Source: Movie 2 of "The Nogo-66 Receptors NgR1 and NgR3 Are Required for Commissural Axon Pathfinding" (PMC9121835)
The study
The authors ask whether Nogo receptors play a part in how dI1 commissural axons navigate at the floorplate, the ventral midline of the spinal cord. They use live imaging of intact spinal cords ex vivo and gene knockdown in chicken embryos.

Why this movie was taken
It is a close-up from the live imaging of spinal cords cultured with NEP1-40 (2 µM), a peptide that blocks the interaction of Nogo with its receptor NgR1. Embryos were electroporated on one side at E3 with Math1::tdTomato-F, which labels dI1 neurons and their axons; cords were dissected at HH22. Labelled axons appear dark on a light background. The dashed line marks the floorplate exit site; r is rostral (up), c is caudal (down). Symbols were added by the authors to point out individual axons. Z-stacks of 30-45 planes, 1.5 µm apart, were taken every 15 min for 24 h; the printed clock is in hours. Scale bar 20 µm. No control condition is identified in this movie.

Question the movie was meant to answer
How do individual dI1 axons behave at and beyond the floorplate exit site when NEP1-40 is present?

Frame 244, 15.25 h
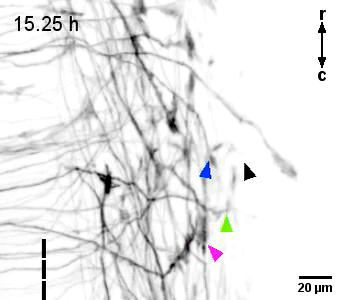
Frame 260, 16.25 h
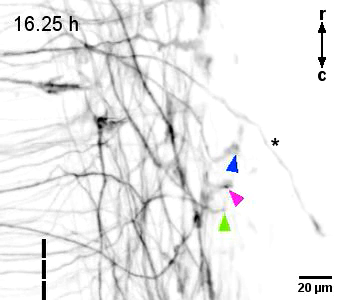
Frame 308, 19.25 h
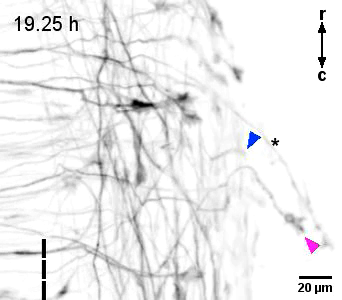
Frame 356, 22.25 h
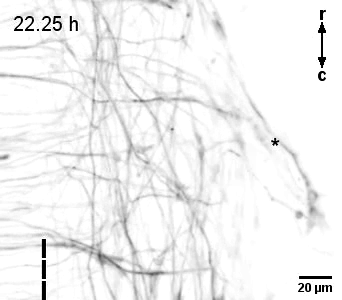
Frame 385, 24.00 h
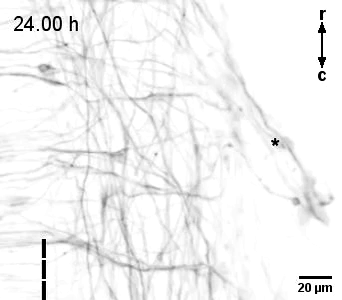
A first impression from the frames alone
A growth cone running caudally stalls at a crossing of shafts and apparently makes a full hairpin reversal, leaving a V-shaped shaft. Seen: a broad growth cone descends until about 19.75 h and stops almost on the junction of the green-arrowhead shaft. At 20.5 h a rod-like tip points rostrally from the same spot. By 21.25 h a slim spindle has run about 60 µm rostrally (about 80 µm/h), and a sharp V of thin shaft lies behind it. Inference: one axon reversed its polarity by nearly 180° without retracting, so a committed caudal axon can still respond to a rostral signal. The identity link between stall and rostral run is probable, because other shafts overlap.

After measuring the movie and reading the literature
A nerve fibre growing tailward makes a U-turn
In a cultured chick spinal cord treated with a Nogo-blocking peptide, one nerve fibre that had crossed the midline and was growing tailward paused, turned almost fully around and ran headward; one fibre in the untreated control did the same over a shorter distance, while none of five other tailward fibres marked by the authors ended up headward.

What could not be tested comes first. The z-stacks are not available, so single-axon identity is inferred from a projection; no rate per condition was measured; and the cue is unknown. One count goes against a general claim: of five author-marked axons that went caudally in Movie 2, none ended rostral while visible. One, the magenta-arrowhead axon, turned rostrally and then ran caudo-laterally again.

The reported event itself is there. Commissural dI1 axons normally turn rostrally after the floorplate. One cone in the NEP1-40 close-up ran caudally at about 70 µm/h, nearly stopped from 18.75 to 20.0 h against a transverse shaft about 61 µm beyond the exit line, then ran rostrally at 60-75 µm/h until 21.5 h. The kymograph track is continuous through the turn, and moving signal leaves the junction as it appears on the rostral limb. Moved to 38,262 other places and times, the same hairpin matched as well only once; the placements are correlated and the path was chosen afterwards, so this is support rather than a strict p value. A new V-shaped shaft lies behind the tip, and its right arm does not pass the vertex. Its left-arm test is ambiguous, and a small rise below the junction at 20.25 h is unexplained. A split cone with a winning rostral branch remains possible; it would still be one axon.

The vehicle panel of Movie 1 holds one clearer example. A cone goes about 31 µm caudally by 5.75 h, hesitates, and runs rostrally until 8.25 h, leaving a single U-shaped shaft. NEP1-40 is therefore not required for such a turn. Its caudal run is shorter than the index axon's, and the scrambled panel was too dense to count.

The interpretation is partly supported. A caudally growing post-crossing axon can resume rostral growth, in two axons. 'Committed' is too strong, the shaft did shorten by about 12 µm, and a rostral signal is untested: shaft contact or joining rostral neighbours fits equally well.

The paper scores only the behaviour at the exit site. Fig. 2, viewed in full, shows no reversal, and none is mentioned in the passages found. The nearest idea in an opened paper is course correction by zebrafish CoPA axons before crossing; the nearest system paper reports caudal turns and stalls without correction in the passages found. What remains new is small: filmed reversal after crossing in one treated and one vehicle axon, and the reminder that a caudal turn is not always final.

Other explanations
1. Two axons, one stopping and another running rostrally from the same spot (about 8%). For: dense shafts, projection, 15-min steps, small rise below the junction at 20.25 h. Against: joined bodies at 20.25-20.5 h, signal transfer, right arm ends at the vertex, 1 of 38,262 displaced hairpins matches.

2. Split cone with a winning rostral branch (about 15%; same axon, so overlaps with the main reading). For: two lobes and side filopodia at 20.25-20.5 h; ambiguous left-arm extension. Against: no lasting stub clearly seen.

3. Two shafts crossing at different depths form the V (about 5%). Against: V is new and the right arm does not pass the vertex. The z-stacks, which would decide, are not available.

4. Drift, splice or display artefact (below 2%): small drift, fixed neighbours.

5. Needs NEP1-40: contradicted by 1 vehicle axon. A change in frequency is untested.

6. Rostral gradient versus shaft contact or fasciculation: cannot be separated here.

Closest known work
Nearest idea, PMC5154073 (opened by keyword): zebrafish CoPA axons that start ventro-posteriorly can correct anteriorly, before midline crossing; PCP-mutant axons turning posteriorly grow on. Differs in species and stage. What is left as new: one treated and one vehicle chick dI1 axon reversing after crossing, filmed.

Nearest system, PMC8248161 (opened by keyword): same culture; control 98% rostral and 2% caudal, caudal turns and stalls after Fzd3 knockdown. No reversal in passages found; its movies not viewed.

PMC10617602 (opened): live caudal turns after Cables1 loss; no reversal found.

PMC7775108 (opened): chick growth cones filmed turning back inside the floorplate with mutant PlexinA1; earlier stage, different direction.

PMC3507651 (opened): CoPA guidance analysed at a fixed stage; no reversal.

PMC5779225, PMC5478281 (abstracts only): randomised post-crossing turning; axon tension and zippering.

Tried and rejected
Blob tracking lost the tip after 20.5 h. The seeded brightest-peak tracker jumped to another cone (index rows of a check, discarded) and left the magenta-arrowhead axon after 15.25 h; its later course was read by eye from the authors' symbol. My first report counted the magenta-arrowhead axon as a second reversal; withdrawn as a correction, because it turned caudo-lateral again. The scrambled panel is too dense to count. Tests that could not be run: depth separation in z-stacks, rates per caudal turn in each condition, two-colour identity.

